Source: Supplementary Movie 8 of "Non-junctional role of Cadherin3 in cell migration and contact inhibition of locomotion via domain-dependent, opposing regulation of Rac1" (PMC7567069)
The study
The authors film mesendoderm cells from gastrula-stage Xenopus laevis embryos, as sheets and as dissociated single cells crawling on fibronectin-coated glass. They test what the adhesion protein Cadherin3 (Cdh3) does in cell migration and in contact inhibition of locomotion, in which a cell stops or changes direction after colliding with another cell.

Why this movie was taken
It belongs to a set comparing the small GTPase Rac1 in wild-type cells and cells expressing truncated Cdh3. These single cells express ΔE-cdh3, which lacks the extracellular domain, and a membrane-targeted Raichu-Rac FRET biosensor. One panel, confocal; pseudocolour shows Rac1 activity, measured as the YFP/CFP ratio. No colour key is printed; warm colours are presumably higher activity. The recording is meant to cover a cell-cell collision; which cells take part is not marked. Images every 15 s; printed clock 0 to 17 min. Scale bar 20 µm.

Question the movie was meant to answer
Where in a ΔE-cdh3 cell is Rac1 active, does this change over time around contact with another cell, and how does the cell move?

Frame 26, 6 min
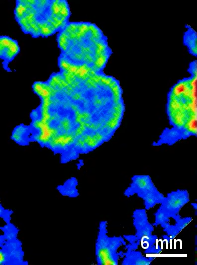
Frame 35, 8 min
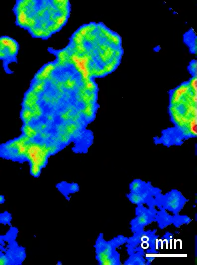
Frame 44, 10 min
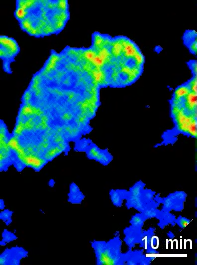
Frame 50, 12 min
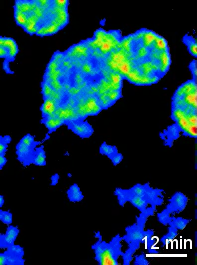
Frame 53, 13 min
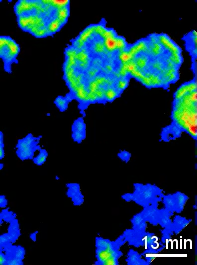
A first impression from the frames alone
The failed front may be responding to a second contact rather than failing to hold. Seen: the opposite front advances until its side meets a low-ratio sheet reaching the field edge (about 31-35), then stalls near 8 min. A higher-ratio body touches the end around 43-44, and the end tapers and retracts by 49-50, after which contact there is lost. The summary explains collapse by weak anchorage. Inference: an encounter with another cell could have stopped and reversed this front, so the central cell would be caught between two contacts and might retain contact inhibition at one. The field edge hides the body's identity, and only one event is seen.

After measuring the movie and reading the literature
Mutant cell's second front touches something, then lets go
In one event, a mutant frog-embryo cell stuck to a neighbour grew a second front that reached something at the picture's edge and then suddenly let go, and the movie cannot show whether the touch caused this or the cell simply came unstuck.

A ΔE-cdh3 cell, already joined to a small partner, builds a Rac1-rich front on its far side, advances for about five minutes, stalls, and then loses that front in under a minute. The first reader suggested that a second cell at the field edge reversed it. This is one event, and the decisive tests could not be run: the uncropped field is not available, and no matched ΔE-cdh3 pair without a second contact was found.

What is seen: kymographs show advance to about frame 35, a hold with high ratio to 47-48, and abrupt loss at 48-50. The description needs correcting. The material reaching the edge at 31-36 is first of all the cell's own arm, since pixels nearer the cell fill first. A better sign of a second body is a blob above the arm at 40-43, becoming an edge body with a notch against the cell at 44-45. What remains there varies more than residue (area CV 0.45 against 0.10-0.14; largest p90 0.67 against 0.34), but its mean ratio often overlaps residue and it nearly vanishes at frame 61. A live margin is somewhat more likely than not; a cell is not shown.

What is untested: cause. The tip had stopped by 35-39, before clear apposition, which counts against contact inhibition. Release 1-2 min after apposition, and signal loss on the facing side one frame before the free tip, count for it, though cell displacement could mimic the latter. Ends also let go without a new cell seen there in three cells: this cell's first tail, Movie 4 and Movie 9. None is a matched control. Partner drift does not decide: it quickens at 43-52, but was also quick at 31-40 without release. I favour ordinary end release (about 55%), with second-contact inhibition at about 20%.

The paper plots Rac1 at the opposite front (Fig 4H), although its text says Rac1 did not change during collisions. It does not mention a second contact. Its ΔE-cdh3 cells as a group fail contact inhibition (N = 37), which counts against inhibition here without excluding it. The nearest opened result, force redistribution between junction and substrate in neural crest (PMC5988567), concerns adhesion loss at the contact, not the far end.

What is left is a caution: this representative cell may not be a clean two-cell collision. The uncropped recording, and lifetimes of far-side fronts with and without a second neighbour, would settle it.

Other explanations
1. Second-contact inhibition (first reader's idea), about 20%. FOR: an edge body more changeable and at times warmer than residue; apposition at 41-45 then release at 48-50; the box facing it falls from 0.77 to 0.42 between 46 and 47 while the free tip stays 0.79; WT cells lose Rac1 at the contact within two minutes (paper). AGAINST: the tip stalled before clear apposition; ΔE-cdh3 cells as a group fail CIL (N = 37, mean 7.6°); the box drop may be displacement; the body may not be a cell; one event.
2. The edge body is the cell's own arm or a fragment torn from it, so there was no second contact, about 20%. This could hold together with ordinary release; the figure is for its being the main account. FOR: the arm grows off-field before anything else is there; the leftover's mean ratio often overlaps residue. AGAINST: its fluctuation and peak ratio exceed four residue patches; separate blob above the arm at 40-43.
3. Front competition, about 5%: protrusion shifts to the junction side (a spike there at 45-49) and the far end weakens. Not separable here.
4. Splice, drift or display artefact: very unlikely. Residue stays fixed and frame difference rises only to 24.4 at 48-49.

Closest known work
Nearest paper opened: PMC5988567 (passages): Xenopus neural crest collisions; matrix adhesions disassemble at the contact and tension builds across the junction. Same: force balance between junction and free end. Differs: adhesion is lost at the contact there, at the far end here. PMC7567069 (source, opened): same movie, failed CIL; no second contact. PMC4552721 (passages opened): E-cadherin-expressing neural crest repress CIL through p120 and Rac1; no second contact in what I read. PMC3773336 (passages opened): pair outcomes on lines, including staying joined. PMC4398973 and PMC6863396 (abstracts only): inter-cellular tension in hemocyte CIL; membrane tension and rear retraction in 3D. Left as new: only the note that this one representative ΔE-cdh3 cell met something else at its far end before losing that front. Title and abstract searches showed no paper on failed CIL at one contact and retained CIL at another in the same cell.

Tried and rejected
Automatic tip tracking and line-edge search switched between cells, and one script failed; dropped for kymographs, fixed boxes and frames. The uncropped field was sought in Fig 4G and is not there. Movie 2 (opened as other3) is too coarse to score fronts. Movie 3 was opened but not viewed. Field-edge colouring as the sole source of the warm pixels is unlikely: the low-ratio sheet cut by the same edge stays blue. Partner drift as proof of pulling was rejected on rechecking: similar drift occurs at 31-40 without release.

